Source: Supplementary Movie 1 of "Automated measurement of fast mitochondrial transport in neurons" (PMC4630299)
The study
The authors test two automated ImageJ methods, optical flow and particle tracking, for measuring mitochondrial movement in primary hippocampal and cortical neurons from embryonic CD1 mice, filmed on a robotic confocal microscope in 96-well plates.

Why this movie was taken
It is a small test region, cropped from a larger movie, used to check the optical flow method. It is the unedited (control) version. Neurons were stained at 9 days in vitro with MitoTracker Green, which labels mitochondria (bright on dark, single greyscale panel). The neuron type is not stated for this clip, and no drug is mentioned. The movie was binned 4x, corrected for drift, rotated and cropped to 100 x 100 pixels (0.432 µm per pixel, about 43 µm across). It has 18 frames, 1.75 s apart, about 30 s; the original interval was 3.5 s, so some frames are interpolated. No clock or scale bar is printed.

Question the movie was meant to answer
Do any of the mitochondria change position during the clip, and if so where, in what direction and how steadily?

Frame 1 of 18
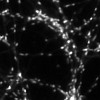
These cultured mouse neurons are keeping mitochondria spread along a mesh of neurites, supplying ATP and calcium buffering far from the cell bodies. MitoTracker Green marks the organelles, so the neurites themselves are mostly seen only as lines of mitochondria, with faint haze along some thin processes.

In neurons generally, kinesin-1, coupled through Miro and TRAK adaptors, carries mitochondria toward microtubule plus ends, and dynein carries them back. In axons, whose microtubules are uniformly oriented, this means outward and homeward travel; dendrites have mixed polarity. Most mitochondria are usually parked at any moment, while a minority run at roughly 0.1 to 1 µm/s or more, often with pauses. The clip asks whether any do so within 30 s, a span in which a fast runner could cross much of this field.

At the start, the population is unevenly distributed. Mitochondria crowd and overlap along a broad curved tract, probably thick dendrites or bundled neurites, and in a dense cluster that may be a branch point or lie near a soma. Slender processes, possibly axons, hold separate rods and dots about 1 to 2 µm long, in places several micrometres apart. There, single organelles should be easiest to follow. One frame cannot distinguish parked mitochondria from moving ones.

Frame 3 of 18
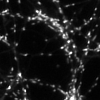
One mitochondrion has probably begun a run along the slender process that crosses the open area, while nearly all the others stay parked. About 3.5 s ago two short rods lay end to end there. Now the outer one, nearer the vertical neurite, has largely left its place, and a single brighter body lies close to its partner's position, with only a faint trace behind. The shift is roughly 1 to 1.5 µm, or about 0.3 to 0.4 µm/s, which fits motor-driven transport along microtubules better than random jiggling. It heads toward the two separate mitochondria farther along the process, and both of those hold still.

The extra brightness roughly equals the two organelles' signals added together, as overlap within the thin neurite would give; fusion is possible but cannot be resolved here. The faint trace lies exactly where the rod used to be, so it probably comes from blending of successive images in this interpolated clip rather than from a stretched end or a mitochondrion left behind. Without knowing the process's polarity, kinesin and dynein cannot be told apart. The crowded tract and dense clusters show no clear displacement, consistent with docked organelles.

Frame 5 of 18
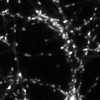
The mobile mitochondrion has probably run alongside its parked partner and begun to emerge beyond it. The faint tail on the side of the vertical neurite disappears, the two organelles briefly make one compact bright body, and a dimmer, longer pair now extends toward the two separate mitochondria. Brightening followed by dimming and lengthening fits temporary overlap within the thin process, and weakens the earlier suggestion of fusion. A short-lived fusion, or the partner leaving while the newcomer stops, remains possible because the organelles cannot be told apart while they overlap.

The leading edge has advanced about 1.5 µm in 3.5 s, roughly 0.4 µm/s, so directed, motor-driven travel has continued without reversal. A brief pause beside the partner cannot be excluded, especially with interpolated frames.

The two mitochondria ahead remain parked. On the vertical neurite, one mitochondrion looks slightly rounder, but its shift is under one pixel, too small to call transport. The crowded tract stays put, consistent with docking.

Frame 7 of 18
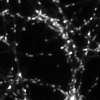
The moving mitochondrion has now passed along its partner and is pulling away, so the joined body resolves into a small round mitochondrion that stays put and a short rod ahead of it. The bright overlap gives way first to a kinked pair, then to two bodies with a narrowing at their junction. This further weakens fusion, though brief contact, or an exchange in which the former partner left and the newcomer stopped, remains possible.

The rod's leading end advanced about 1 µm in 3.5 s, roughly 0.3 µm/s, in the same direction. Its motors are probably still pulling it along the microtubules, perhaps a little more slowly, but the difference is near the measurement limit. The next parked mitochondrion is about 3 µm ahead.

On the vertical neurite, the mitochondrion noted earlier creeps about 0.3 µm toward the bright cluster while its neighbours hold still. This could be a slow start or loosely tethered movement. The crowded tract remains docked.

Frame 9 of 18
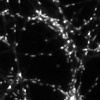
The running mitochondrion has pulled fully clear of its partner and is still heading the same way, so the two are now separate organelles with a dark gap of about 1 µm between them. This clean separation argues further against lasting fusion, though the pair may still have swapped roles while they overlapped. The rod advanced about 1 µm in 3.5 s, again roughly 0.3 µm/s, with no pause or reversal evident. Such persistence suggests one motor type dominates on this stretch of microtubule. The next parked mitochondrion is now about 2 µm from its leading end.

A second change appears at the lower end of the bright group beside the crowded tract. One compact mitochondrion dims and gains an arm about 1 to 1.5 µm long, reaching toward a bright neighbour. A motor may be stretching it, or a hidden organelle may be sliding out from beneath it; a single step cannot decide.

The creeping mitochondrion on the vertical neurite adds less than 0.1 µm, so it has nearly halted after moving roughly 0.6 µm one way since the start. A brief pause in slow transport and a tether reaching its limit would look the same.

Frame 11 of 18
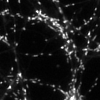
The running mitochondrion keeps going in the same direction at an almost unchanged rate, so one motor type probably still dominates on this microtubule stretch. The rod advanced about 1 µm in 3.5 s, again roughly 0.3 µm/s, and kept its length, which fits a whole organelle being hauled rather than stretched. The gap to its former partner has widened to about 2 µm, while the parked mitochondrion ahead holds still, now only about 1 µm from the leading end. Another close pass is likely if the run continues.

Just below the bright group beside the crowded tract, two neighbouring dots become one slanted rod. The lower one probably slid upward by roughly 0.8 µm to meet its neighbour; contact, overlap and fusion look alike here. The mitochondrion with the arm, slightly higher in this group, thickens again at its upper end, so overlapping organelles shifting locally now seems at least as plausible as motor-driven stretching. The rest of the tract and the vertical neurite stay essentially docked.

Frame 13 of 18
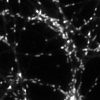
The running mitochondrion has reached the next parked one, so a second close pass may be starting. The rod moved another 1 µm or so in 3.5 s, again about 0.3 µm/s without turning back, and its leading end now meets the side of the small round organelle, which has not moved. The rod approaches slightly to one side, so the two may lie side by side in the same thin process or in neighbouring bundled ones. Contact alone is not fusion. If the motors pull on as before, the rod should emerge beyond.

Below the bright group beside the tract, the two mitochondria that merged into a slanted rod are separating again, the lower one reappearing at its original place about 0.8 µm away. The faint bridge still joining them may be blending in this interpolated frame. This back-and-forth suggests tethered jostling rather than lasting fusion or transport. Just above, the arm thins while its base stays bright, and its tip extends toward the bright neighbour, so stretching or sliding remains open. Elsewhere, apart from a small local rearrangement in the upper left cluster, the population stays docked.

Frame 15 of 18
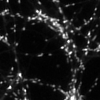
The running mitochondrion has kept moving and is now sliding along the second parked one. Its trailing end advanced about 1 µm in 3.5 s, roughly 0.3 µm/s, while the far edge of the joined pair barely moved, so the two now form one shorter, curved and brighter body. That is what overlap in a narrow process would produce, and it resembles the first pass. Fusion remains possible until the rod either emerges or stays. The last separate mitochondrion ahead is still parked, about 2 µm beyond.

In the group beside the crowded tract, the mitochondrion with the arm has become compact and bright again, and the link to its neighbour has disappeared. The extension was therefore reversible, and the base regained about the signal it had lost to the arm, so little or nothing seems to have been handed to the neighbour. Either a stretched organelle recoiled or an overlapping one slid back, and neither amounts to sustained transport. The two dots just below are fully separate again and back where they began, consistent with tethered jostling. The upper left cluster rearranges locally again; most other mitochondria stay docked.

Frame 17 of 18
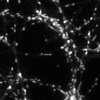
The running mitochondrion has passed the second parked one and sped up. The joined body resolves into the small round mitochondrion, still in its original place, and a separate rod of about 2 µm beyond it. This second separation argues against lasting fusion, though a brief contact or an exchange of similar organelles remains possible.

The rod shifted about 2.6 µm in 3.5 s, roughly 0.7 µm/s and more than twice its previous pace, in the same direction and without clear lengthening. Drag or tethering may have eased once it cleared its neighbour, or more motors may have engaged; the movie cannot tell which. The dim rod ahead of the fading joined body midway fits blending in an interpolated frame, so it is poor evidence for stretching.

The rod now touches or nearly touches the last parked mitochondrion, which has not moved. A second mover may also be arriving: at the edge of the field, on a faint process leading toward the dense cluster at the foot of the vertical neurite, a mitochondrion appears where there was none, probably carried into view. On the vertical neurite, the creeping mitochondrion shifts about 0.2 µm farther toward the bright cluster. The armed mitochondrion beside the tract stays compact, and nearly all others remain docked.

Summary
These neurons combine a mostly parked mitochondrial population, which probably provides local ATP and calcium buffering, with occasional long-distance delivery. Over about 28 s, one mitochondrion ran along a slender process while nearly all others stayed within about 1 µm of their starting positions. The run began by 3.5 s. The mobile organelle overlapped its parked partner at about 3.5–7 s, emerged beyond it by 10.5 s and was clearly separate by 14 s. It reached a second parked mitochondrion at 21 s, overlapped it at 24.5 s and lay beyond it, touching or nearly touching a third, at 28 s. Such persistence fits a microtubule motor working in one dominant direction, though kinesin and dynein cannot be distinguished here. The overlaps resolved, so passing is likelier than lasting fusion. Elsewhere, mitochondria rearranged locally: one beside the crowded tract extended an arm at 14–21 s and was compact again by 24.5 s with its signal restored, while a neighbouring dot shifted about 0.8 µm and returned, consistent with tethering. In the last 3 s another mitochondrion appeared at the field's edge, probably carried into view.

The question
Yes: one mitochondrion clearly changes position. It travels along the slender process crossing the open area, away from the vertical neurite and toward the crowded tract. Its net displacement is about 10.5 µm in 28 s, averaging nearly 0.4 µm/s: perhaps 0.4–0.5 µm/s early, a steady 0.3 µm/s through the middle, then about 0.7 µm/s in the last interval. No reversal or long pause is evident. Frames 1, 9, 13 and 17 show this best; identity is less certain during overlap in frames 3–7 and 15. A second mitochondrion, on the vertical neurite, creeps about 1 µm toward the bright cluster. The movie answers clearly for the main run, but only partly for crowded regions. Interpolation limits judgement of brief pauses, and because the first two frames are identical, as are the last two, the opening and closing speeds are the least certain.

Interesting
The runner passes two parked mitochondria without visibly displacing them. Thin processes may hold separate tracks, or docking may be strong. Each parked organelle is in the same place and looks much the same after the pass, which favours passing, but exchange of similar organelles is possible. Photoactivating one mitochondrion and labelling microtubules, with faster imaging, would test this; syntaphilin, which anchors axonal mitochondria to microtubules (PMC4930613), could be removed to test anchoring.

The mitochondrion on the vertical neurite creeps about 1 µm over the clip, some 0.6 µm of it in the first 10.5 s. The neurite and the cluster at its foot stay within about 0.2 µm, so movement of the whole neurite is unlikely; slow transport or slippage of a loose tether fits better. Its mean speed, about 0.04 µm/s, is just under the 0.05 µm/s used in one study to call a mitochondrion motile (PMC5084152). Confidence in the shift is good, in its cause low. Membrane labelling and longer tracking would help.

On a process beyond the crowded tract, two touching mitochondrial signals part slightly: their centres move from about 1.3–1.4 to 1.6 µm apart by frame 9 and the dip between them deepens and stays. They already look two-lobed in frame 1, so neighbours drifting apart is likelier than fission, though late separation of a constricted organelle is possible. A photoactivatable matrix marker with labelled Drp1, at higher resolution, would show whether they were initially continuous.

